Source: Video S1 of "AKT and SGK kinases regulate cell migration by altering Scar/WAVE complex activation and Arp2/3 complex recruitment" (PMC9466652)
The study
The authors ask what two related kinases, PKB/AKT (gene pkbA) and the SGK-family kinase PkgB (gene pkgB), do in cell movement, by comparing the parental strain Ax2 with cells lacking one or both genes. They examine cell shape, protrusions, speed, directionality and the actin machinery.

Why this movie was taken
It is the basic comparison of the strains' shape and protrusions. Live, unlabelled cells crawl under a layer of agarose in a folate gradient (folate is a chemoattractant) and are filmed by differential interference contrast (DIC) microscopy; there is no fluorescent marker, and the grey relief shows cell outline and surface texture. Four stacked panels, top to bottom: WT (Ax2), pkbA-, pkgB-, and the double mutant pkbA-/pkgB-. One frame every 2 s; the printed clock (min:s) runs from 00:00 to 01:58. Scale bar 10 µm. The direction of the gradient is not marked.

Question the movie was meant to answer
What kinds of protrusions do cells of each strain make as they migrate, and how do cell shape and movement compare between the strains?

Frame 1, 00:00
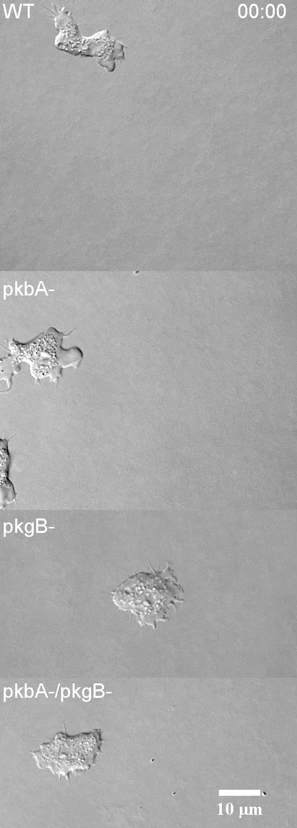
These are Dictyostelium amoebae squeezed under agarose, which crawl by pushing out actin-filled protrusions at the front while myosin II contracts the rear. In earlier work, folate acts through a G-protein-coupled receptor and Ras, and PKB/AKT and PkgB are then activated by TORC2 (PMC4865869) and PDK1; PKB/AKT is recruited through PIP3, whereas PkgB is anchored to the membrane constitutively. Their substrates help link the signal to the cytoskeleton, so removing one or both asks which kinase sets the type of protrusion and the cell's polarity.

At the start, the wild-type cell is elongated and bent, with smooth, organelle-free lobes at one end and thin spikes at the other. This suggests broad pseudopods at a front and retraction fibres at a tail, although one frame cannot show direction. The pkbA- cell also extends a rounded clear lobe, from which organelles are excluded, probably by a dense actin network or because it is a fresh bleb. The pkgB- and double-mutant cells are more compact: their granular cytoplasm reaches almost to the edge, which bears many short, pointed projections and no large lobe. In the pkgB- cell these crowd one half, opposite a smooth, tapered end, so it may already be polarised; in the double mutant they dot most of the perimeter. With so few cells, whether this reflects lost PkgB or a passing shape must come from the movement.

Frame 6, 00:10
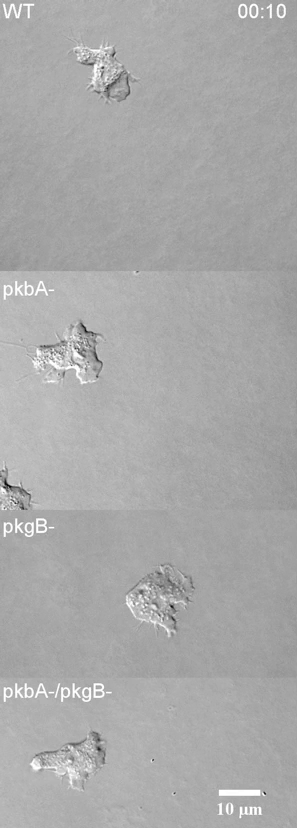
Wild-type and pkbA- cells are now clearly translocating, because protrusion at one end is matched by retraction at the other. The wild-type cell replaces its front lobe with new clear lobes at the same end, bending its path, while the spiky end follows, which confirms the front and tail inferred earlier. In the pkbA- cell, the rounded lobe spreads within 2 s into a broader, angular sheet, and neighbouring lobes succeed it; probably actin fills or rebuilds the cortex of a bleb-like protrusion. Its rear withdraws, leaving long retraction fibres, so losing PKB/AKT alone has not stopped this cell polarising.

The pkgB- cell advances only about 3 µm, keeping its tapered end behind while small jagged projections and thin folds gather on the opposite side, which supports the polarity suspected at the start. A small smooth lobe swells at one leading corner by 00:06 but shrinks to a point by 00:10. The double mutant stretches more than it travels, drawing out a narrow tail whose tip stays in place behind a spiky fan, perhaps from slow detachment. Both therefore can polarise, though neither makes a large clear lobe.

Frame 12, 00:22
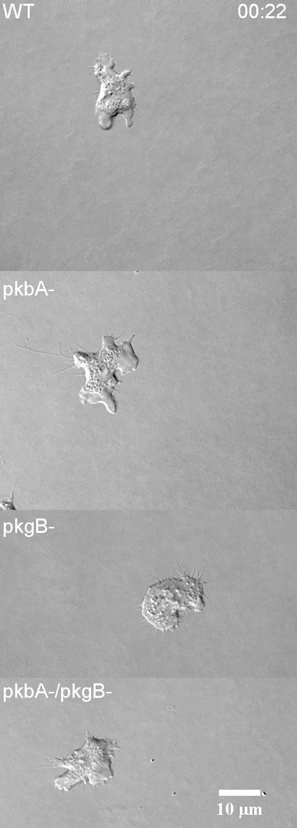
The pkbA- cell is cycling its front quickly. Its first sheet draws back, leaving spikes probably stiffened by actin bundles, then a new organelle-free sheet spans the front within about 2 s. By 00:22 that front has split into two diverging clear lobes while the rear, still tethered by branched fibres, draws in. PKB/AKT is therefore dispensable for making broad pseudopods here; whether its loss favours splitting is unclear, since the wild-type cell also now extends two lobes as its tail follows.

The pkgB- cell bends into a kidney shape with a rounded, granular rear. It creeps only a few micrometres, with its longest spikes clustered at one leading corner, so it polarises but its front is mainly filopodium-like.

The double mutant is exchanging one rear arm for another. By 00:14 its flank pushes out a small, smooth-tipped lobe, which stretches backward and fills with granules to make a second arm by 00:22. Meanwhile the original tail, whose tip had held its place, shortens and thins into retraction fibres, and the spiky front gains about 3 µm. It can therefore travel and release a rear, and can start a small lobe, but the lobe does not become a front.

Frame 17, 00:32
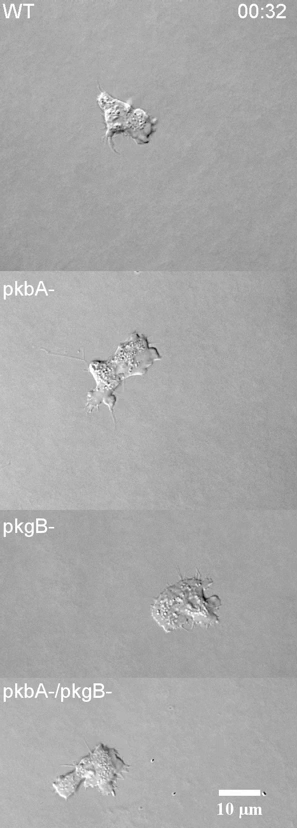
The wild-type cell resolves its split front by keeping one pseudopod and abandoning the other. Both lobes push at first, then one widens into a clear sheet within about 4 s and granular cytoplasm flows in behind it. The loser collapses to a thin, curved fibre, so the cell turns. Probably actin assembly and Ras activity concentrate in the winner, though these are not visible here.

The pkbA- cell makes a similar choice more slowly. One branch extends, broadens and fills with granules, while the other shrinks to small knobs and a spike but persists at 00:32, so front selection does not strictly require PKB/AKT.

The pkgB- cell partly fills its concave side and, around 00:30, briefly forms another small, smooth lobe among its spikes, so small lobes recur at its front but do not take it over.

The double mutant absorbs its original tail by about 00:28, leaving only fine fibres. Its newer arm becomes the rear instead: the arm's granular, bulbous end stays put while the spiky front advances about 3 µm, drawing out a narrow neck. Detachment or contraction therefore succeeds at one rear site while lagging at another.

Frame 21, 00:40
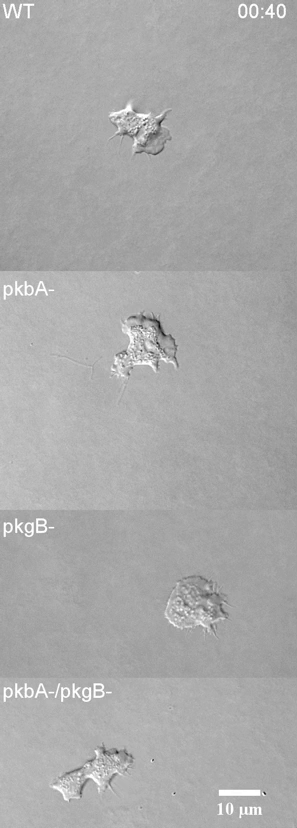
The wild-type and pkbA- cells both renew their fronts in bursts. The wild-type front stays blunt and then spiky for several seconds before a broad clear lobe opens beside the spikes by 00:40. In the pkbA- cell, a knobbed, organelle-free lobe emerges from one corner by 00:36, spreads into an angular sheet within 2 s, then fills with granules as spikes reappear along its rim. This repeat of the lobe-to-sheet sequence would suit a bleb-like start followed by actin assembly, though DIC cannot tell that from rapid actin-driven extension. The abandoned branch is drawn into the body, and the branched retraction fibre is left on the substrate, so the rear detaches without PKB/AKT.

The pkgB- cell closes its notch and rounds up. Its smooth rear advances about 3 µm and its spiky front slightly less, so it moves as a compact body rather than extending.

The double mutant swells a smooth, clear lobe from its flank by 00:36, which shrinks within about 4 s to a narrow, spiky stub. Its rear stays put while its front fan narrows and gains little ground, so here both rear release and sustained extension look weak.

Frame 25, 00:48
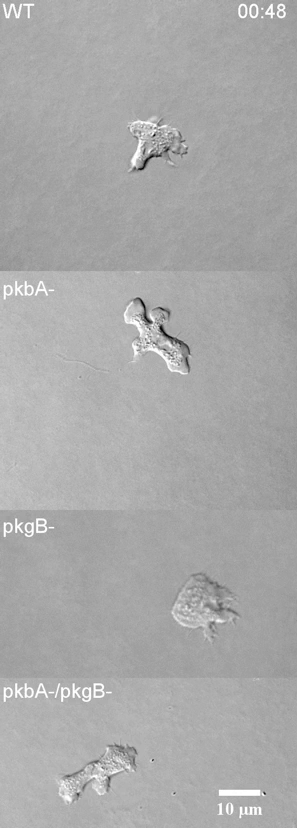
The pkbA- cell has lost its single dominant front: organelle-free lobes now push from opposite ends, stretching the body into an X. A lobe at one corner collapses into blurred, ruffle-like spikes by 00:44, then a rounded lobe regrows there, with a smaller one beside it, while the opposite arm smooths and fills with granules. The old tail knob and its fibre shrink. Without PKB/AKT, protrusion stays vigorous, but one front may suppress others less well; the wild-type cell is only a partial contrast, since it too pushes out a second, narrow arm beside its main front. Its tail nonetheless advances about 4 µm, so it keeps a clear rear.

The pkgB- cell keeps creeping at much the same pace: its spiky front and smooth rear each gain 1–2 µm, and its spikes lengthen into prongs without a broad clear lobe.

The double mutant's stalled rear arm finally moves up by about 2 µm, more than its front, while the stub on its flank thickens into a blunt knob. Release of this arm is therefore delayed, not absent.

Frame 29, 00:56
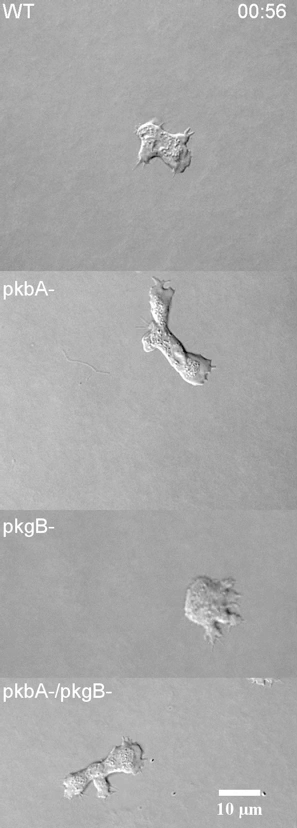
The pkbA- cell is now running two active fronts at opposite ends, stretching its body from about 22 to 28 µm. At one end, two neighbouring lobes compete: the smaller at 00:48 elongates and fills with granules, while the larger collapses by 00:54 into a granular knob trailing retraction fibres. At the opposite end, a smooth clear dome appears by 00:52, spreads into an angular sheet within 2 s and is jagged by 00:56, repeating the lobe-to-sheet sequence. Competition therefore works between neighbours but has not silenced the distant front, perhaps because inhibition or membrane tension acts weakly across this long cell.

The wild-type cell instead lets its side arm fail: the arm's tip broadens and ruffles by 00:54, then draws back to a short, spiky corner, while the main front keeps swelling small organelle-free lobes that granules follow.

The pkgB- cell's rear gains about 3 µm while its front stalls, its projections becoming thicker and finger-like. It can clearly retract; forward extension looks limiting.

The double mutant's front rounds, then becomes spiky again, gaining about 2 µm while its rear lags.

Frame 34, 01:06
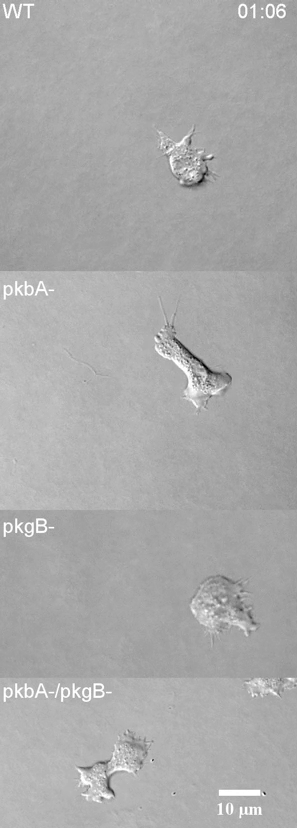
The pkbA- cell has resolved its two opposed fronts, so my suggestion that competition could not silence the distant front was premature. One end collapses from a clear sheet into a granular, knobbed stump, drawing in about 11 µm in 10 s and leaving long retraction fibres. At the other, a small smooth bulge appears beside the spikes at 00:58, becomes a wide organelle-free sheet by 01:02, then splits into two lobes. Without PKB/AKT, a cell can therefore still turn a front into a rear, presumably by losing actin assembly there and contracting with myosin II.

The wild-type cell likewise commits to one side: a clear sheet widens by 01:02, then fills with granules as the old arms shrink to a spiky tail.

The pkgB- cell partly fills the gaps between its fingers and extends one leading corner about 3 µm, while its rear barely moves.

The double mutant's side knob broadens and merges with its advancing rear, leaving two spiky masses joined by a thin neck, perhaps reflecting poorly coordinated protrusion and retraction.

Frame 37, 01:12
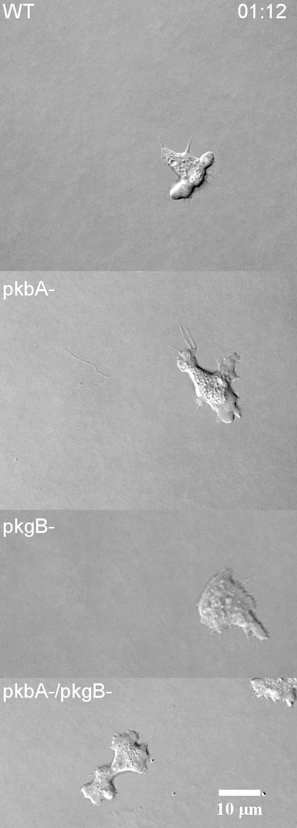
The pkbA- cell confirms its choice of front: its former second front now behaves as a tail, moving up about 7 µm in 6 s. The fibres' outer tips move with it, so they are letting go rather than tethering the cell. Ahead, a smooth dome arises between the two lobes within 2 s, advances, and is jagged with a fresh rounded tip by 01:12. One old lobe collapses to fibres, while the other becomes a thin, spiky side sheet, so fronts are still renewed by replacement and partial competition.

The wild-type cell likewise pushes clear lobes from both ends of its leading edge, one by 01:08 and the other by 01:12, as its tail shrinks. Front splitting is therefore not peculiar to losing PKB/AKT.

The pkgB- cell channels growth into one narrow, granule-filled finger, gaining about 3 µm; its rear follows by 2 µm and other spikes shorten.

The double mutant barely travels: its smaller mass contracts and loses spikes, its larger one forms small knobs, and the neck persists, suggesting weakly coupled ends.

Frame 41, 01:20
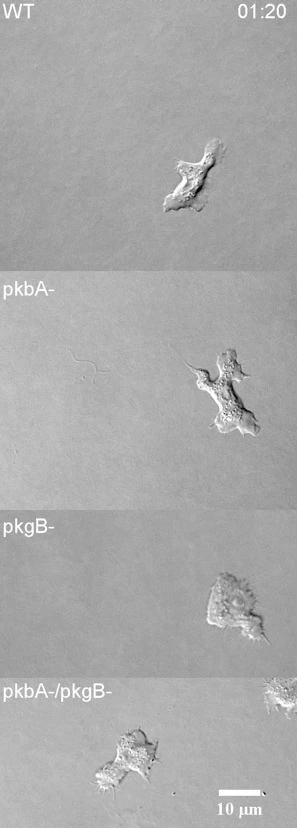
The wild-type cell now pushes fronts from opposite ends, stretching from about 15 to 22 µm: one lobe thins into a ragged sheet while the other spreads, turns jagged and opens a side sheet. The old tail shrinks to a corner. Opposed fronts, like splitting, are therefore not peculiar to losing PKB/AKT.

The pkbA- cell shows its best bleb-like event yet. By 01:14 a smooth, organelle-free crescent swells from its flank, with a line separating it from the granules, perhaps the old cortex, which in other cells under agarose is left behind as a scar when a bleb expands (PMC7007555). By 01:16 the line is gone, and two clear lobes then push the front forward, becoming angular by 01:20. Its side sheet, which had looked like a losing protrusion, widens and fills with granules.

The pkgB- cell's finger stalls and broadens, keeping a thin tip, while its rear gains about 2 µm.

The double mutant's smaller mass advances about 3–4 µm, and the neck shortens and thickens, so its ends are better coupled than I suggested. At its front, small smooth lobes open by 01:14 and merge into a blunt clear rim by 01:18, which is partly spiky again by 01:20. It too can start lobes, but they gain only about 1 µm.

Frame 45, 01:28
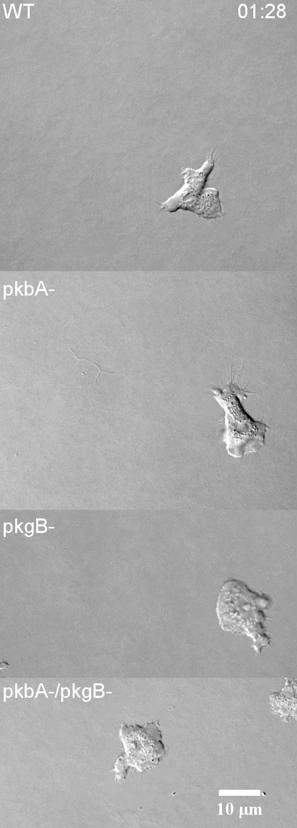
The wild-type and pkbA- cells both resolve their competing fronts here. In the wild-type cell, the side sheet wins: it clears and broadens by 01:24, then fills with granules, while the opposed ends narrow to a spiky arm and a tapered corner. A later protrusion can thus displace established fronts.

The pkbA- cell pushes a smooth dome between its two lobes by 01:22. The dome turns ragged within 2 s and draws back to spikes by 01:26, before a wide clear sheet replaces it. The front gains about 5 µm as the rear moves up about 7 µm. The side sheet collapses into a fan of retraction fibres, so its earlier widening did not save it.

The pkgB- cell's finger narrows as its rear gains about 2 µm. A small rounded lobe swells from its leading side by 01:28, so it can make one, perhaps a bleb.

The double mutant draws its smaller mass into the larger, leaving a stubby tail. Its rear gains about 5 µm, so it can evidently contract, while its front gains about 3 µm along a narrow, organelle-poor rim that ends jagged. Forward extension again trails retraction, as in the pkgB- cell, though it is not absent.

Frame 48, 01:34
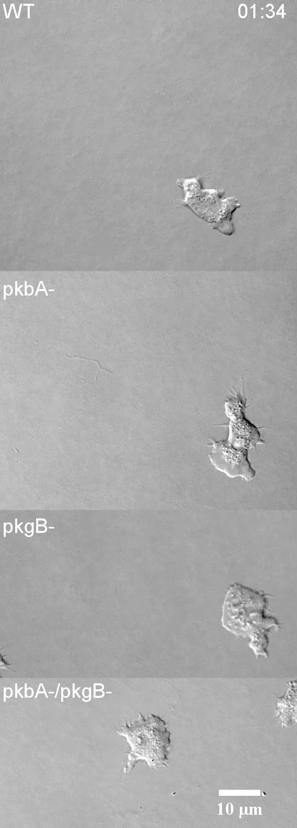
The wild-type cell turns its winning side sheet into a single dominant front, consistent with assembly and contraction being coordinated along one axis. A rounded clear lobe appears there by 01:30 and advances about 4 µm by 01:34, while the spiky arm and tapered corner are drawn into a short, knobbed tail.

The pkbA- cell again rebuilds its front. The clear sheet turns ragged within 2 s, a pointed lobe and a side sheet push out by 01:32, and these form one broad fan by 01:34. Granules then enter its base, suggesting cytoplasmic flow behind the expanding edge. The front gains about 5 µm and the rear about 3 µm, so the body stretches and narrows into waists. Thin side fibres stay in place as the body slides past, as expected if they adhere to the substrate.

The pkgB- cell's small lobe is replaced by spikes within 2 s. A second small, thin lobe opens beside it by 01:32 and is drawn to a point by 01:34, so neither becomes a sheet. Initiating a lobe is thus not enough; sustaining its expansion may be what fails. The double mutant's stubby tail thins to a spike while its spiky front gains 1–3 µm.

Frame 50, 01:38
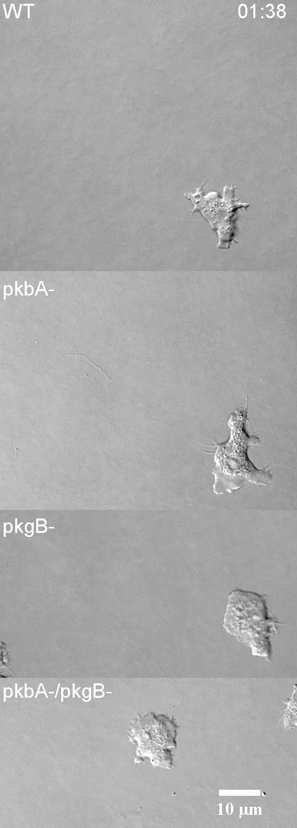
The pkbA- cell splits the fan it had just built. By 01:36 the clear front has divided into a broad lobe and a narrower arm. By 01:38 the broad lobe has turned angular with a concave, jagged edge, while the arm diverges and grows spikes. The granular cytoplasm still moves forward, carrying a smooth oval body, probably the nucleus or a contractile vacuole, about 4 µm out of the waist. With the rear up about 3 µm, front splitting evidently does not stop the cell advancing.

The wild-type cell's single front was short-lived: its lobe gains about 3 µm but narrows to a blunt, granular tip, while a finger-like arm grows on the opposite side of the body. Its knobbed tail still follows by 2–3 µm.

The pkgB- cell fills the notch beside its finger, making a broad, granular wedge that gains only about 1 µm, so it again consolidates more than it extends. The double mutant reduces its tail to a small knob and rounds up, its spiky front gaining about 1.5 µm.

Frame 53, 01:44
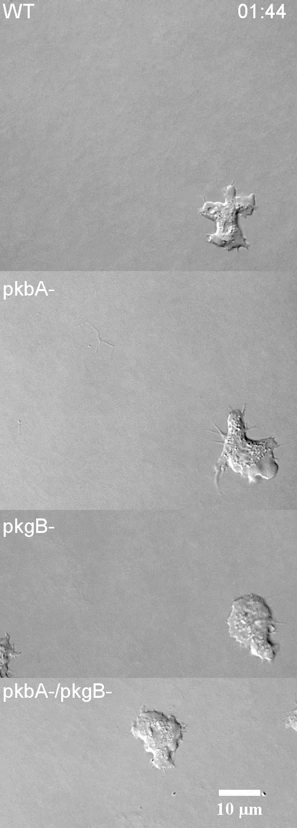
The pkbA- cell again resolves a split by replacing the front. By 01:40 its broad lobe has collapsed to a spiky strip, while a smooth, organelle-free dome swells between it and the neighbouring arm. By 01:44 clear lobes lead on the arm's side, granules have filled the arm, and the strip is a curved retraction fibre. Measured against the substrate, because the field shifts at 01:42, its front gains about 4 µm and its rear about 7 µm, so contraction and detachment keep pace.

The wild-type cell becomes cross-shaped: its blunt tip reopens into a broad sheet and a side spike swells into a clear lobe, then broadens. With the finger-like arm persisting, only the knobbed tail draws in (about 3 µm). The single axis I inferred at 01:34 was therefore transient.

The pkgB- cell rounds its body and narrows its wedge, both ends gaining only about 1 µm. The double mutant absorbs its small knob and spreads its spiky broad end by 1–2 µm, while the opposite end thins to a stump that stays put. Neither forms a large clear lobe.

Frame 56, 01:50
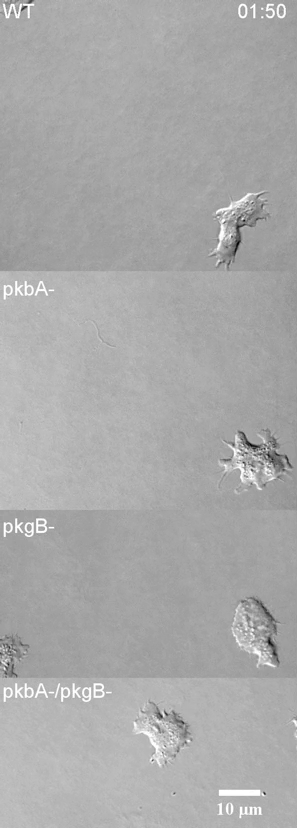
The wild-type cell resolves its cross shape by keeping only two of its four arms, so competition is at work but has not yet chosen a front. The knobbed tail and finger-like arm are drawn in by 01:50, while the side lobe and opposite sheet advance about 3–4 µm, stretching the cell to about 21 µm; both then turn spiky.

The pkbA- cell becomes star-shaped: its clear dome turns ragged, then fills with granules, and a small organelle-free lobe opens on the neighbouring arm. Its rear still moves up about 5 µm against 3 µm at the front. A short arm beside the curved fibre holds its place as the body moves away, so it is probably an adhesive remnant being drawn out.

The pkgB- cell keeps its wedge and gains about 2 µm. A second pkgB- cell coming into view also has a spiky edge, but by 01:48 it spreads a thin, organelle-free sheet a few micrometres wide, which is ragged by 01:50; this again shows small, short-lived sheets rather than none. The double mutant bends into a crescent, with its spiky convex side gaining about 1 µm while the stump stays put.

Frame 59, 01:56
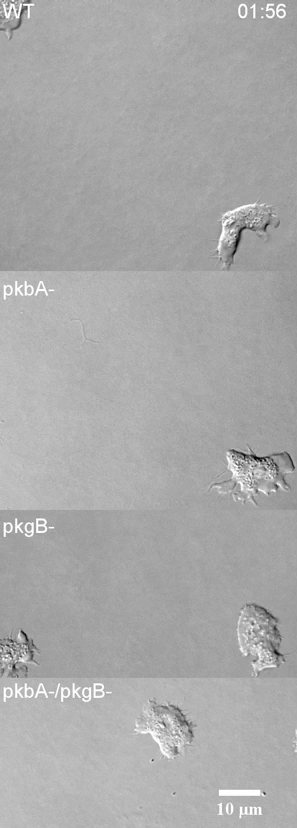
The pkbA- cell renews protrusion at several sites at once. By 01:52 organelle-free sheets swell from its front and from two places along its lower flank, the outer one near the curved fibre. The short arm beside that fibre is drawn back into the body, leaving the fibre stretched behind it, as expected of an adhesive remnant. The outer flank sheet then stays in place and thins into a ragged remnant as the body moves on, so a fresh protrusion can also be abandoned within seconds. The front sheet is angular with a concave edge by 01:56, while the spiky upper arm is absorbed. Allowing for a field shift at 01:56, front and rear each advance about 4–5 µm.

The wild-type cell swells a clear lobe from one arm by 01:52, then bends into a hook as that lobe shrinks to a ruffled remnant; the opposite arm persists. A second wild-type cell moves into the field behind a smooth clear lobe.

The pkgB- cell opens only a small, brief sheet at its wedge tip, but the second pkgB- cell forms a clear, pointed lobe, so small lobes are not excluded. The double mutant finally draws in its stump by about 3 µm against 1 µm of frontal gain, again showing delayed retraction and weak extension.

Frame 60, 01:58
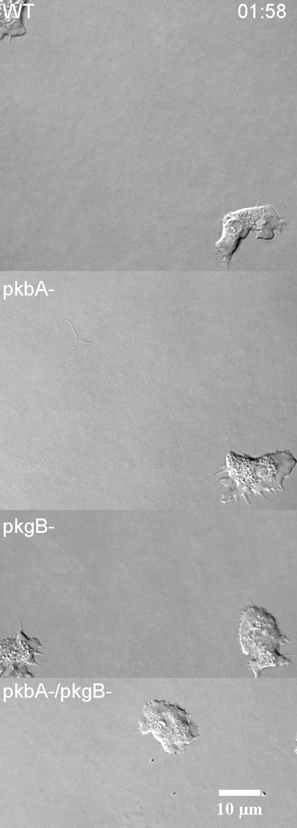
The pkbA- cell ends the movie rebuilding one broad front. Its angular sheet merges with the neighbouring arm within 2 s into a wide organelle-free sheet, while its flank protrusions dwindle to spikes and retraction fibres. Allowing for another apparent field shift, its rear advances about 2 µm, with at least a similar gain at the front, which is cut off by the field edge.

The wild-type cell instead reopens its ruffled remnant into small clear lobes as the opposite arm thins to a spike, so that arm was not finished.

The second pkgB- cell keeps its small pointed lobe, now tipped with a thin spike, and opens another small rounded lobe beside it, so it too starts lobes repeatedly without yet building a broad front. The first pkgB- cell barely changes, and the double mutant creeps about 1 µm behind spikes.

In these few cells, losing PKB/AKT spares large, fast-renewing pseudopods, whereas losing PkgB, alone or with PKB/AKT, leaves compact, spiky, slow cells with only small lobes. PkgB therefore probably supports sustained front expansion, though actin itself is not visible here.

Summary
Dictyostelium amoebae under agarose move by coupling actin-driven protrusion at the front to contraction and detachment at the rear. In earlier work, chemoattractant signalling activates PKB/AKT and PkgB, which help link it to the cytoskeleton.

The wild-type cell renewed organelle-free lobes, chose between split fronts (00:32) and drew its tail in. It sometimes made opposed fronts (01:20) or a cross shape (01:44). The pkbA- cell did much the same with large, fast-changing sheets. It turned one of two opposed fronts into a rear by 01:06 and ended rebuilding a broad front (01:58).

The pkgB- cell stayed compact, granular and spiky but polarised throughout. It could retract its rear, but formed one narrow finger (01:12) and only small, brief lobes (00:06, 00:30, 01:28). The double mutant also extended mainly spikes, with small lobes that soon shrank or stayed narrow (00:14, 00:36, 01:18). It absorbed its first tail by about 00:28, but a second arm lagged, drawing out a neck (00:40 and 01:12), and was mostly drawn in by about 01:28. Net displacement was roughly 60 µm for the wild-type cell and 68 µm for the pkbA- cell once its field shifts are allowed for, against 30 µm for pkgB- and 25 µm for the double mutant.

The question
Wild-type and pkbA- cells make broad, clear pseudopods that split and are replaced within seconds, and they stay angular or elongated. The pkgB- and double-mutant cells make mainly short, filopodium-like spikes with occasional small lobes, stay compact apart from stretched phases, and cover about half the distance or less (00:00, 00:40, 01:12, 01:38, 01:58). PkgB loss therefore goes with the defect, while PKB/AKT loss alone is well tolerated.

The movie answers the question partly: protrusion type and shape are clear, but there is essentially one cell per strain. It cannot establish average speed, directionality (the gradient is unmarked), differences between the two PkgB-lacking strains, or the actin mechanism.

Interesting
First, the pkbA- cell's rounded lobes repeatedly become angular sheets within about 2 s, and at 01:14 a line separates a lobe from the granules. Blebs in similar cells are rounded, expand abruptly and leave a scar of old cortex (PMC7007555), so these lobes may start as blebs that actin then fills; moderately confident. Image F-actin and membrane together at faster frame rates, and inhibit myosin II.

Second, cells lacking PkgB start small lobes that do not become lasting fronts: the pkgB- lobes give way to spikes by 01:34, the double mutant's blunt rim at 01:18 is spiky again 2 s later, and the second pkgB- cell's lobes are still small at 01:58. PkgB may sustain expansion rather than initiation; low to moderate confidence. A companion movie fits this: one pkgB- cell re-expressing PkgB makes broad clear lobes and moves about 20 µm in 78 s, against about 8 µm for a pkgB- cell. Track lobe lifetimes in many cells with Arp2/3 and active-Ras reporters.

Third, the pkbA- cell sheds a retraction fibre by 00:40 that remains to 01:58, straight at first, later curved and kinked. It is probably a tube of membrane that lost tension; what it contains, and whether followers sense it, are guesses. Label membrane and actin, compare shedding across strains, and watch cells that meet fibres.

